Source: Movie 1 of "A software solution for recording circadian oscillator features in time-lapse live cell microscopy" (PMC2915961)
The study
The authors present Circadian Gene Express, an ImageJ plugin for semi-automatic tracking of single moving cells in time-lapse films, outlining the nucleus and measuring reporter level, nucleus size, displacement and division time.

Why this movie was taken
It is the example fluorescence dataset for testing the software. Mouse NIH3T3 fibroblasts stably express Rev-VNP, a short-lived nuclear yellow fluorescent protein (Venus-NLS-PEST1) driven by regulatory sequences of the clock gene Rev-erbα; yellow reports the amount of this protein in each nucleus. Cells were grown to confluence, given 100 nM dexamethasone for 30 min to synchronise their clocks, then filmed in medium with 10% serum at 37°C. Single widefield panel, 20× objective, YFP filter set. The printed clock runs from 0 to 72 h; 289 frames imply about 15 min per frame, although the paper states 30 min for such films. No scale bar is given.

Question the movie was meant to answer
How do reporter brightness, nucleus size, position and division of individual cells behave over three days?

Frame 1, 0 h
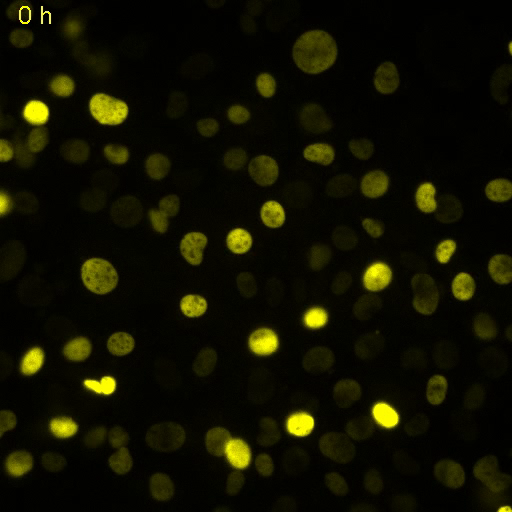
These confluent NIH3T3 fibroblasts each carry their own circadian clock. In the known mouse circuit, CLOCK-BMAL1 switches on Rev-erbα, Per and Cry; PER and CRY then shut CLOCK-BMAL1 down, and REV-ERBα represses Bmal1, so Rev-erbα transcription rises and falls about once a day. Rev-VNP reads out that promoter: the NLS gathers Venus into the nucleus, and the PEST sequence speeds its destruction, so brightness can fall as well as rise, lagging transcription by the time needed for synthesis, maturation and decay. Dexamethasone, acting through the glucocorticoid receptor, has just pushed the clocks toward a common phase, and the film asks how well single cells keep it while they move and divide.

At the start, the cells hold very different amounts of reporter, from nearly saturated nuclei to ones barely above background. A shared phase need not mean equal levels: transgene expression, nuclear volume and residual Venus probably all contribute, and one frame cannot separate them from phase. Most nuclei are smooth interphase ovals with dark spots, probably nucleoli or dense chromatin that exclude Venus. One very large round nucleus may be polyploid, and a small, intensely bright two-part one may be abnormal or dying. No mitosis is evident.

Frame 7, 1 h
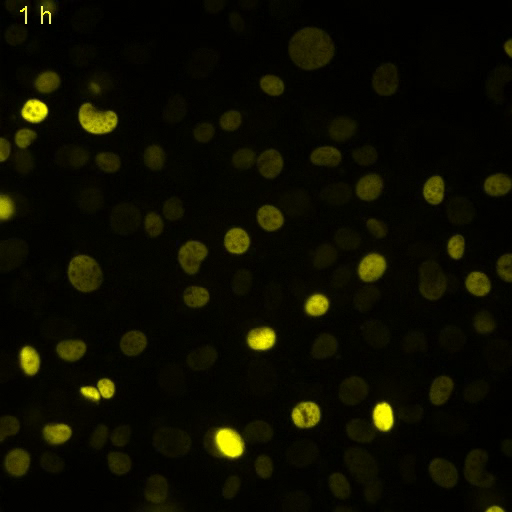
Most fibroblasts are losing Rev-VNP, so destruction of the PEST-tagged protein now outpaces its replacement. Bright, medium and faint nuclei dim gradually together, including the very large round one, while keeping their shape and roughly their size, so dilution by growth or division is not the cause. In other cells, glucocorticoids rapidly induce Per1 and can repress Rev-erbα. A similar drop in promoter activity, begun during the dexamethasone pulse, probably underlies this fall. Photobleaching or a focus change could also contribute; a later recovery would argue against bleaching alone. One bright nucleus overlapping a dim neighbour brightens instead, through either synthesis or a change in its height and shape.

The cells remain motile despite confluence: neighbouring nuclei slide apart, and a large bright nucleus becomes deeply indented, perhaps pressed by an adjacent cell or its own cytoskeleton. The two-part nucleus I called possibly dying has separated into two smooth bodies, so two cells, perhaps recent sisters, now seem likelier. No mitosis is evident.

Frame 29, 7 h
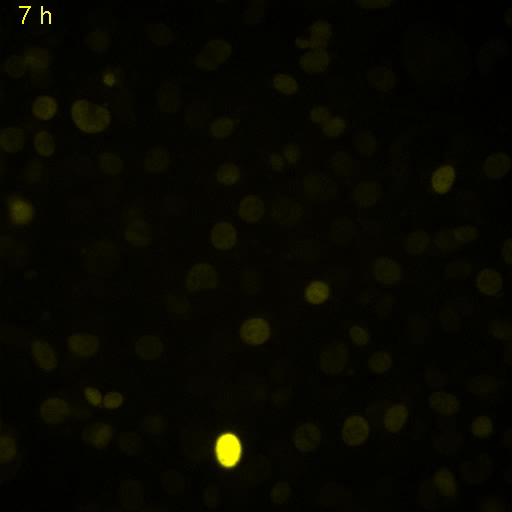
The cells are clearing Rev-VNP towards a shared low point: nearly every nucleus fades steadily over six hours, including several that began near saturation. Such a sustained fall suggests that Rev-erbα promoter activity stays low while PEST-directed destruction continues, probably reflecting the dexamethasone response and the repressive phase it set. Bleaching may still contribute. One nucleus remains saturated, which hides any decline; it may hold a much larger reporter pool or have impaired turnover.

A burst of divisions runs through this decline. Between 3 and 4 h at least four nuclei in the right half spread into haze, as reporter escapes at nuclear envelope breakdown, and give compact daughter pairs within 30-45 min. Mitosis therefore does not require high Rev-erbα output. The very large round nucleus loses its outline at 3.5 h, stays one diffuse mass for about an hour, then resolves into three or four unequal bodies that persist, pointing to a slow, multipolar division of a probably polyploid cell. The indented nucleus has largely rounded out, so its deformation was reversible.

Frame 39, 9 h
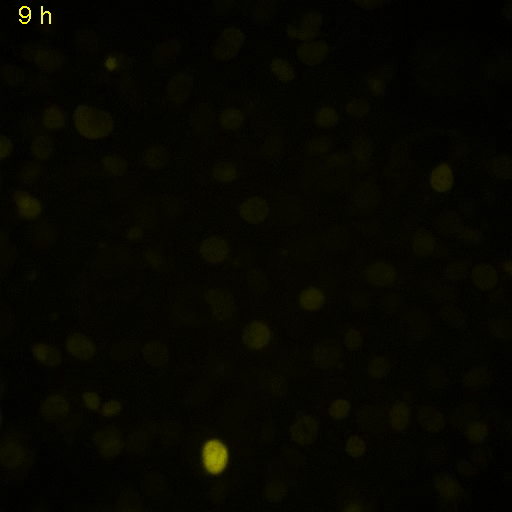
One fibroblast now completes a clear mitosis, while the population keeps clearing Rev-VNP. Right of the brightest nucleus, a sharp oval nucleus gives way at about 8 h to a broad, faint haze. Its nuclear envelope has probably broken down, releasing the reporter into the cytoplasm. Within about half an hour, two small, defined bodies appear and then draw apart: daughter nuclei that have probably rebuilt their envelopes and re-imported Venus through its NLS. Division therefore causes a brief dip in nuclear signal through relocalisation, which a tracker should not mistake for a clock trough.

The brightest nucleus drops out of saturation, revealing dark, probably nucleolar, spots, and fades steadily without dividing. This weakens my suggestion of impaired turnover; a large starting pool is likelier. Almost all its neighbours also dim further, with no general recovery yet, consistent with continued low Rev-erbα promoter activity, though bleaching remains possible.

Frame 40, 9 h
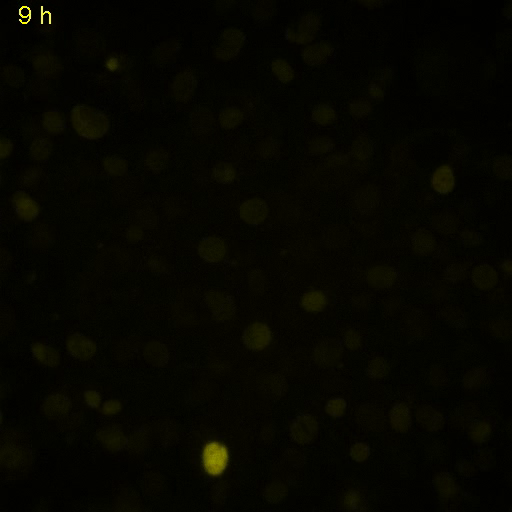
The new daughter cells are moving apart while the population's Rev-VNP keeps draining. The two nuclei born at about 8 h stay compact and similar in size, and the gap between them widens by roughly a fifth. This is probably the daughters respreading and crawling away after cytokinesis, though cell boundaries are not visible. They hold comparable reporter, as expected if mitosis shared the released pool about equally. In other NIH3T3 work, sisters also inherit their mother's clock phase. The small pair at lower left barely moves, so separation is not equally fast in every such pair.

Elsewhere, the brightest nucleus and most others fade slightly without a matching change in size. Faint Rev-VNP remains confined to many nuclei, which argues against simple autofluorescence and probably reflects leftover protein plus low, continuing synthesis. No population-wide recovery is visible, so the trough has not clearly been passed, and bleaching still cannot be excluded.

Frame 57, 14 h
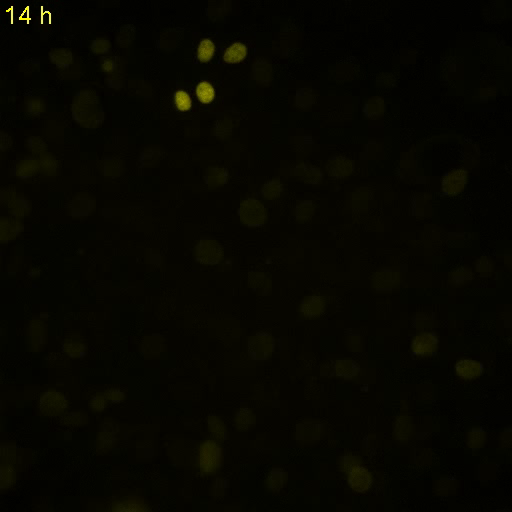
Two neighbouring fibroblasts near the top switch Rev-VNP synthesis strongly back on, while most cells remain near their trough. The lower one brightens severalfold between about 10 and 12 h, before dividing, so its rise is not caused by the compaction of daughter nuclei. The upper one stays dim until it divides near 12 h, and its daughters then brighten rapidly. By 13 h the lower cell has also divided, with haze around its two new nuclei, probably reporter still being re-imported. All four daughters are bright by 14 h.

Because the rise comes before mitosis in one cell and mostly after it in the other, mitosis alone is unlikely to trigger it. Their close timing suggests related cells sharing clock phase. In other NIH3T3 work, divisions tend to occur a few hours before the Rev-erbα reporter peak, which would fit.

Two nuclei toward the lower right brighten modestly, yet the formerly brightest nucleus keeps fading without dividing. Recovery is therefore patchy, and bleaching cannot stop nuclei with renewed synthesis from brightening.

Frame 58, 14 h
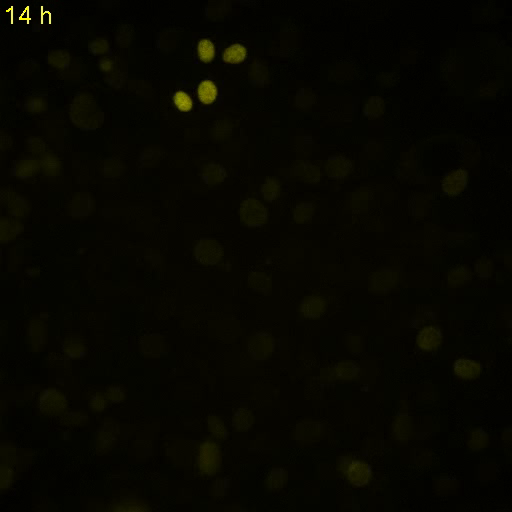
The four bright daughter cells are settling into early interphase and still adding Rev-VNP, with little change elsewhere over this short step. In the lower pair, both nuclei enlarge, by roughly a tenth in length, and move a little further apart while their surface brightness changes little. The upper pair stays the same size and almost stationary but brightens by 15-20%. Total nuclear reporter therefore rises by a similar amount, about 15%, in all four, so swelling is not diluting it. Probably chromatin is decondensing and the younger nuclei are swelling as import continues while fresh Rev-VNP is made, though flattening of the cells could also widen their outlines.

The haze seen around the lower pair at 13 h is no longer evident. That fits the reading that it was reporter released at mitosis and then returned to the nuclei through its NLS.

Most other fibroblasts remain near their trough, and the modestly bright cells toward the lower right show no clear further rise. Strong recovery is therefore still confined to these two families, and the interval is too short to judge clock phase elsewhere.

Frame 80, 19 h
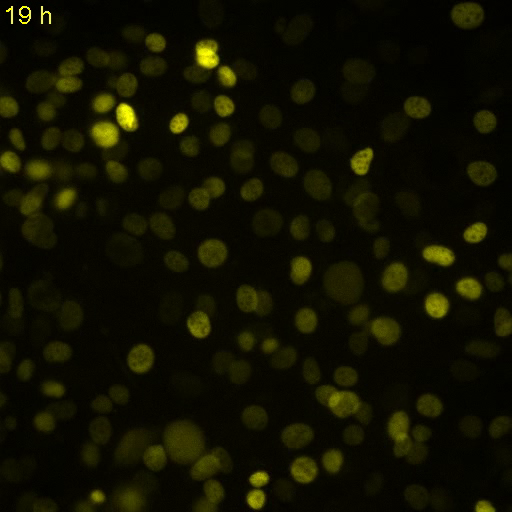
The fibroblasts are now entering a population-wide rise in Rev-VNP. From about 16 h, faint nuclei brighten across the field, most steeply after 17 h, and two beside the leading families go from barely visible to very bright. This shared upswing, about a day after dexamethasone, fits renewed CLOCK-BMAL1 drive on the Rev-erbα promoter and rules out bleaching as the sole cause of the earlier fall.

The four early daughters probably lead in phase. They climb until about 17 h, then at least three fade by 19 h without enlarging, so degradation now outpaces synthesis rather than growth diluting the protein. The fourth stays bright, but an overlapping nucleus adds to its signal. Phases are therefore spread by hours.

Divisions continue: a diffuse haze near the centre at 18 h becomes two small nuclei, probably reassembled daughters. Lower down, a large textured nucleus becomes a broader smooth disc, suggesting nuclear envelope breakdown.

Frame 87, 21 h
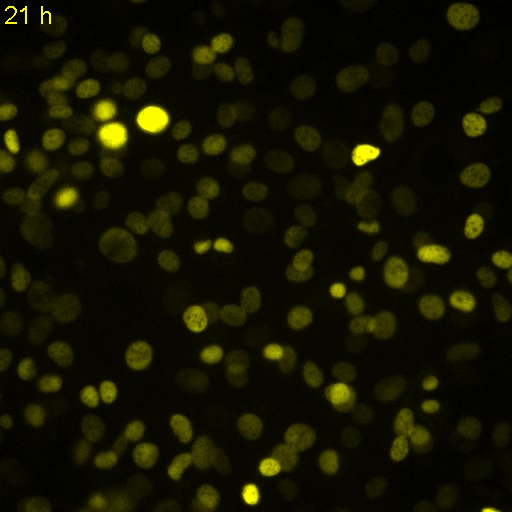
Several fibroblasts divide almost together while Rev-VNP is generally high, in line with the clock-division coupling known in other NIH3T3 work. The broad smooth disc toward the bottom becomes diffuse, then resolves into two bars that separate into daughter nuclei, confirming the suspected envelope breakdown. A second large disc right of centre, a round nucleus near the centre and one at lower right likewise give way to haze and then compact pairs. Daughters outshine the preceding haze mainly because re-import concentrates the released reporter, not necessarily through new synthesis.

Clock phases remain spread. The early leading families now fade, including the pair whose overlap had kept it bright, while an indented nucleus at upper right and two in the upper left cluster climb toward or into saturation. Beside those two, the brightest nucleus shifts by about one nuclear width: one lobe shrinks as another grows, then a single saturated oval remains. It probably squeezed past a neighbour, though two overlapping nuclei could look similar; the abrupt final brightening is too fast for synthesis alone.

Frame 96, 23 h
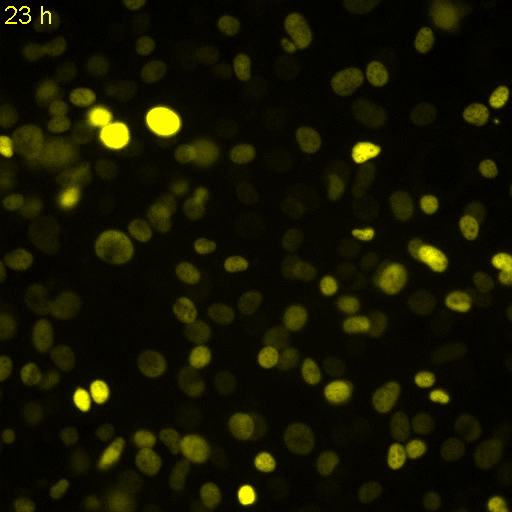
A cluster of divisions continues while Rev-VNP is high in many fibroblasts. Near the right edge, a large nucleus loses its outline around 22 h and becomes a faint elongated haze. Two compact daughters then form about two nuclear lengths apart, so anaphase and respreading probably carried them far apart within an hour. Left of centre, one of two stacked nuclei also disappears, and two small bodies emerge by 23 h. Three other nuclei, including the large one at upper right, are now broad hazes with no daughters yet, probably in mitosis with the reporter released.

Phases still diverge. A close pair at lower left, probably sisters, brightens steadily in near unison without shrinking, pointing to synthesis and fitting a shared inherited phase. Most of the early leading families have faded further, as degradation overtakes renewal. The centre daughters born near 21 h separate and dim as they widen, so swelling or flattening may contribute there. Saturation hides any further rise in the brightest nuclei.

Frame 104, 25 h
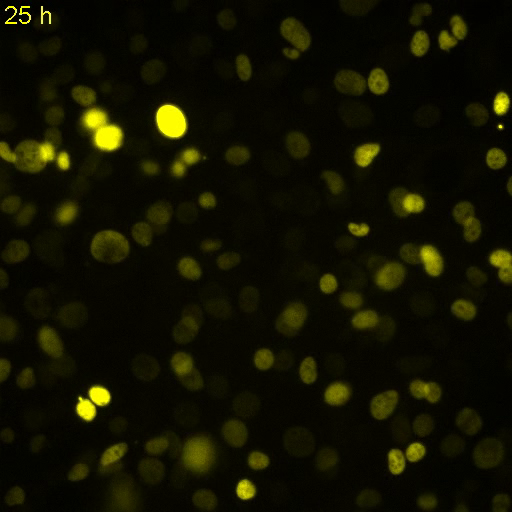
Many fibroblasts have passed their Rev-VNP peak and are clearing it again. Nuclei across the upper left, centre and lower left dim without generally enlarging, and the bright one near the bottom drops out of saturation. Degradation now probably exceeds synthesis as PER-CRY repression returns. The fall is uneven: two neighbouring nuclei near the right edge, similar at 23 h, diverge, one brightening while the other fades. Saturation still hides the brightest nuclei.

The three hazes have resolved into compact bodies, supporting the earlier reading of mitosis. Those at upper right and far left each yield two, probably daughters re-importing reporter. Three bodies lie where the third haze was, below the brightest nucleus, but one of them is a daughter of the stacked nucleus that divided near 23 h and has since crawled in beside the other two. That third mitosis was therefore probably bipolar. A large nucleus toward the bottom turns into haze near 25 h, probably newly entering mitosis.

In the bright lower-left pair, one nucleus gains a tiny satellite, perhaps a nuclear bleb or micronucleus.

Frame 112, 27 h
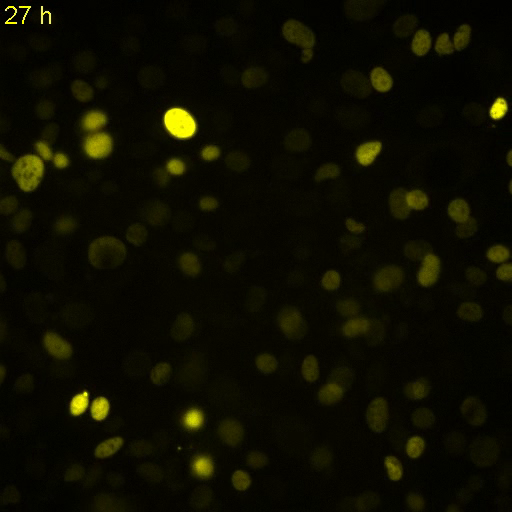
The fibroblasts are still clearing Rev-VNP: most nuclei dim without general enlargement, including the two bright ones in the upper-left cluster, so destruction still outpaces synthesis as expected during PER-CRY repression. The brightest nucleus now shows dark spots, probably nucleoli, as it begins to leave saturation. The large nucleus at far left goes against the trend, brightening and showing its dark spots more sharply; it probably runs late in phase, though rounding or a change in height could contribute.

The haze toward the bottom splits near 26 h into two bodies that become compact and bright within about half an hour and move apart, confirming mitosis. That speed, while most cells are losing reporter, points to re-import into rebuilt nuclei rather than new synthesis. Below the brightest nucleus, the two new daughters nearly double their separation while the third body, already dimmer, fades, in keeping with its separate origin.

The satellite in the lower-left pair stays with its nucleus as it moves, supporting a bleb or micronucleus.

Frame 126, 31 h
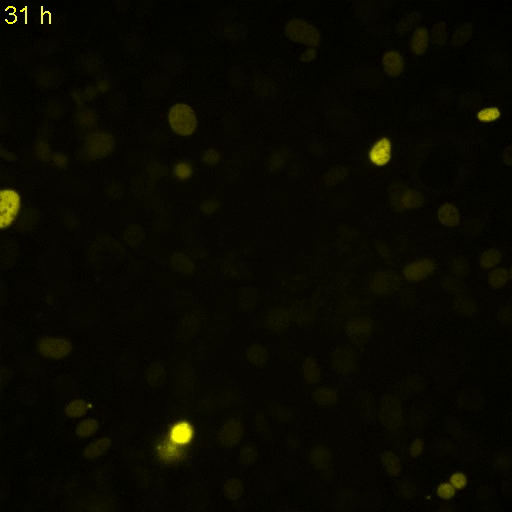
Most fibroblasts now fall to a second Rev-VNP trough, and a few cells remain high. The formerly brightest nucleus leaves saturation by 28 h, then dims severalfold by 31 h at similar size. This shows how quickly PEST-directed destruction empties the pool once the promoter is repressed. The lower-left pair also fades together, as expected of sisters sharing phase; the satellite now lies just outside its nucleus, making a micronucleus likelier than an attached bleb.

The large far-left nucleus brightens for several hours, favouring synthesis over a change in height, and probably runs late. The indented nucleus at upper right differs: it peaked near 22 h, halved by 27 h, then regains about half as much again by 30 h. A second rise eight hours after a peak is not simple lateness; promoter activity outside the clock or altered turnover is possible.

At lower right, two faint touching nuclei, present since about 27-28 h with no haze before them, brighten slowly as their neighbours fade, so they are not newborn daughters. Toward the bottom, the two bodies formed near 26 h draw together and brighten after 29 h, then one shrinks and becomes an irregular haze. Rounding and death seems likelier than another mitosis so soon, but is unproven.

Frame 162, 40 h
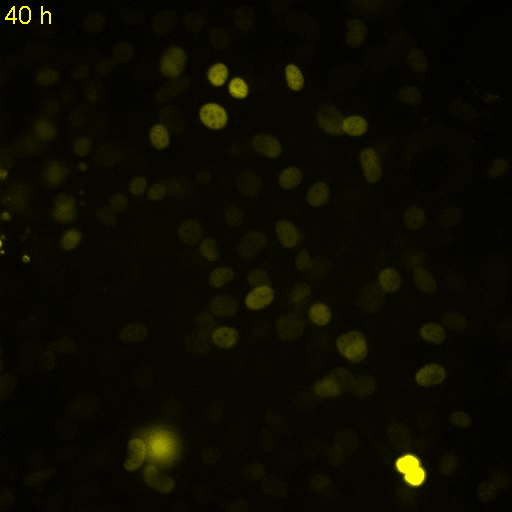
The fibroblasts pass through a deep second Rev-VNP trough and start another circadian rise. Nuclei fade almost to background by 34-35 h, then brighten across the field from about 37 h with sharp outlines. This fits relief of PER-CRY repression and renewed CLOCK-BMAL1 drive, with the field regaining a given brightness about 23 h after the previous upswing. Near the top, a nucleus brightening early, at 35 h, spreads into haze just after 36 h and resolves into two compact daughters by 37 h, which then enlarge and brighten together, indicating new synthesis.

The cell at upper right that rose twice finally fades; the far-left one leaves view while still bright.

Some cells are dying. A compact bright nucleus near the right edge shrinks and then breaks into granules just after 32 h, as in apoptosis. Bright fragments drift in at the left edge from 37 h, perhaps remains of the cell that left there. The two bodies toward the bottom merge by 33 h into a persistent, slowly fading out-of-focus ball, supporting death, probably with detachment and stalled proteasomal turnover.

The lower-right pair instead saturates during the trough, still compact and touching; opposite clock phase or rounding before death could explain it.

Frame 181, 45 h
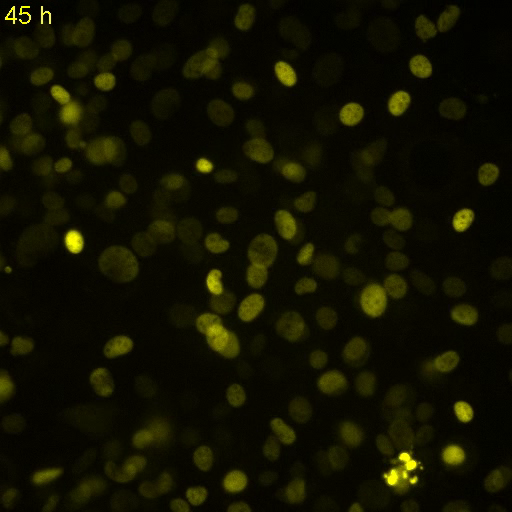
The fibroblasts are now well into their second circadian rise. Rev-VNP builds gradually across most of the field, and many nuclei barely detectable at 40 h are sharp and bright by 45 h. The very large nucleus at left emerges from background by about 42 h and keeps brightening at similar size, so new synthesis, probably under CLOCK-BMAL1 drive, outpaces destruction. Phases remain spread: the leading nuclei near the top, including the early daughters, are already fading.

The saturated lower-right pair gains a third lobe near 43 h and breaks into bright granules by 45 h. This resembles apoptotic fragmentation and favours rounding before death over an opposite clock phase. The suspected dead, out-of-focus ball persists to 43 h, then largely vanishes by 44 h, too abruptly for its earlier slow decay; lysis or detachment is likely.

Nearby, a faint disc brightens with the population, then becomes a broad haze by 45 h, probably envelope breakdown at mitotic entry.

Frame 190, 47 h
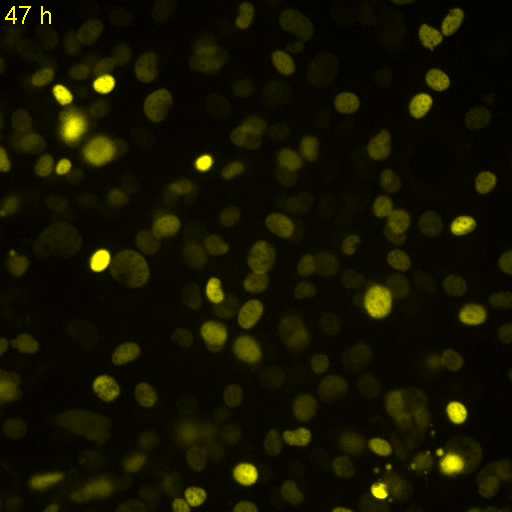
The fibroblasts are spreading across their second Rev-VNP peak rather than rising together. In the upper-left cluster, nuclei brighten steadily, some to saturation. Below and to the right, two large faint nuclei emerge without shrinking, so continued promoter drive probably outpaces destruction. Other cells, including the leaders near the top and several toward the lower right, fade without swelling, as expected once PER-CRY repression returns. Dimming and brightening nuclei sit side by side, pointing to separate cellular phases rather than a field-wide imaging change.

The saturated left-hand cell crawls more than a nuclear length to meet the very large nucleus, yet their reporter levels stay very different.

The fragmented pair scatters into small bodies within about an hour, leaving one bright remnant, which strengthens the case for apoptosis. A neighbouring bright nucleus saturates as a broad faint disc becomes clearer around it: perhaps a rounding, leaking cell, or simply an overlapping nucleus.

The lower-left cell that turned to haze at 45 h is still a smooth, tapering, reporter-filled shape over two hours later, with no daughters. Normal mitoses here rebuild nuclei in about an hour or less, so it is probably arrested in mitosis or has lost its nuclear barrier some other way.

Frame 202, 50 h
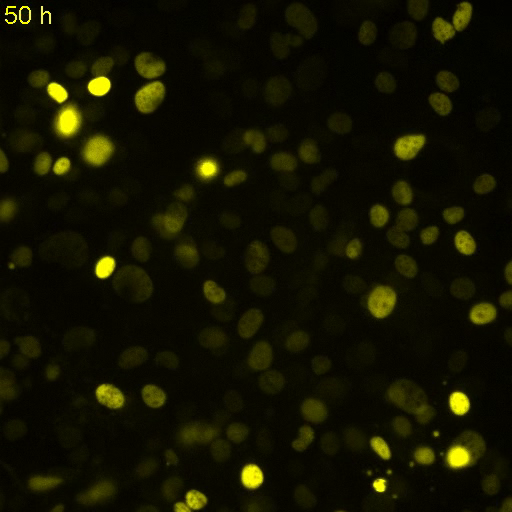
Most fibroblasts have now passed their second Rev-VNP peak. Across the centre, lower field and upper right, nuclei dim without general enlargement, so destruction again exceeds synthesis, as expected when PER-CRY repression returns. This decline comes roughly a day after the one seen around 25 h, consistent with a near-daily rhythm. Late cells run against it: two neighbouring large nuclei at upper left brighten together without shrinking, their dark nucleolar spots sharpening, and one at upper right also climbs. The two neighbours may be related cells sharing phase.

Right of centre, a faint nucleus broadens into haze late in the 48th hour, and two small, brighter nuclei occupy its place about an hour later, probably daughters that re-imported the reporter. The lower-left cell that had stayed hazy since 45 h fares differently: it blebs and disperses into faint debris by 49 h without daughters, so it has probably died.

The compact saturated nucleus left of centre abruptly loses its sharp edge around 48 h, then persists as a haloed ball without producing daughters. Rounding and death seem likelier than mitosis. The broad disc at lower right persists beside its bright companion, making an overlapping nucleus likelier than a leaking cell.

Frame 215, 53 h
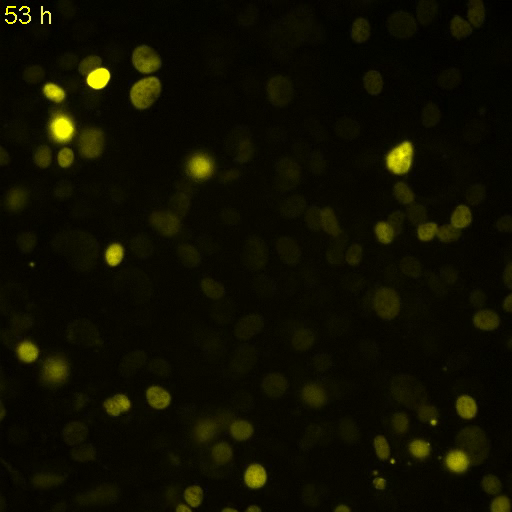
The fibroblasts are draining Rev-VNP towards a third trough, as PEST-directed destruction again outruns promoter output under presumed PER-CRY repression. Most nuclei across the centre and right fade steadily without swelling. The large one right of centre dims severalfold, the very large left-hand one sinks almost to background, and its formerly saturated neighbour leaves saturation. Late cells still stand apart: the upper-right nucleus brightens as it becomes more angular, probably through synthesis plus some change in shape or height, while the two large upper-left neighbours hold a plateau.

At lower left, a small faint nucleus brightens over about two hours, becomes compact and nearly saturated by 53 h, then abruptly turns into a broad, blurred ball. The cell left of centre followed a similar course and now persists as a wider, dimmer ball without daughters. Both probably rounded up and are dying, concentrating then releasing reporter, although the newer cell could still be entering mitosis. The apoptotic remnant at lower right fades.

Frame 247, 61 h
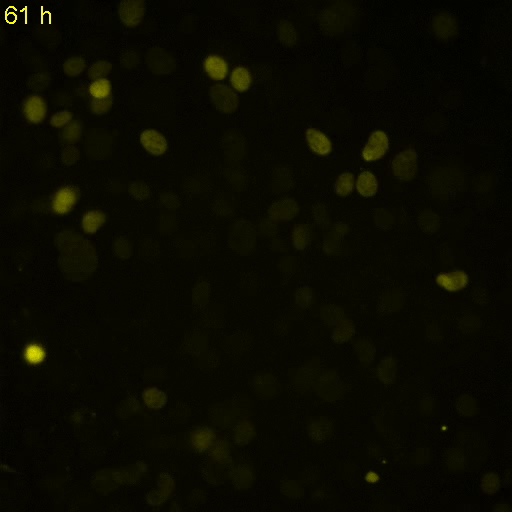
The fibroblasts pass a third Rev-VNP trough, and a subset then begins another rise. Most nuclei sink almost to background by 57-58 h. The two large upper-left neighbours leave their plateau and dim severalfold by 58 h without swelling, and the angular upper-right nucleus follows later, so destruction outpaces synthesis on staggered schedules. From about 58 h, nuclei at upper left, upper right and the right side brighten gradually without shrinking, probably as PER-CRY repression lifts. A close pair near the top rises together, perhaps sisters sharing phase. Much of the lower field remains dim to 61 h, consistent with spreading phases or weaker amplitude. The field's three troughs, centred near 12, 35 and 59-60 h, put successive cycles about 23-25 h apart.

At lower left, the blurred ball contracts around a bright core, then fades without daughters, favouring death over mitosis. Its compact neighbour saturates during the trough, through late phase or possibly rounding before death. The ball left of centre vanishes within about 15 minutes at 56 h, suggesting lysis or detachment.

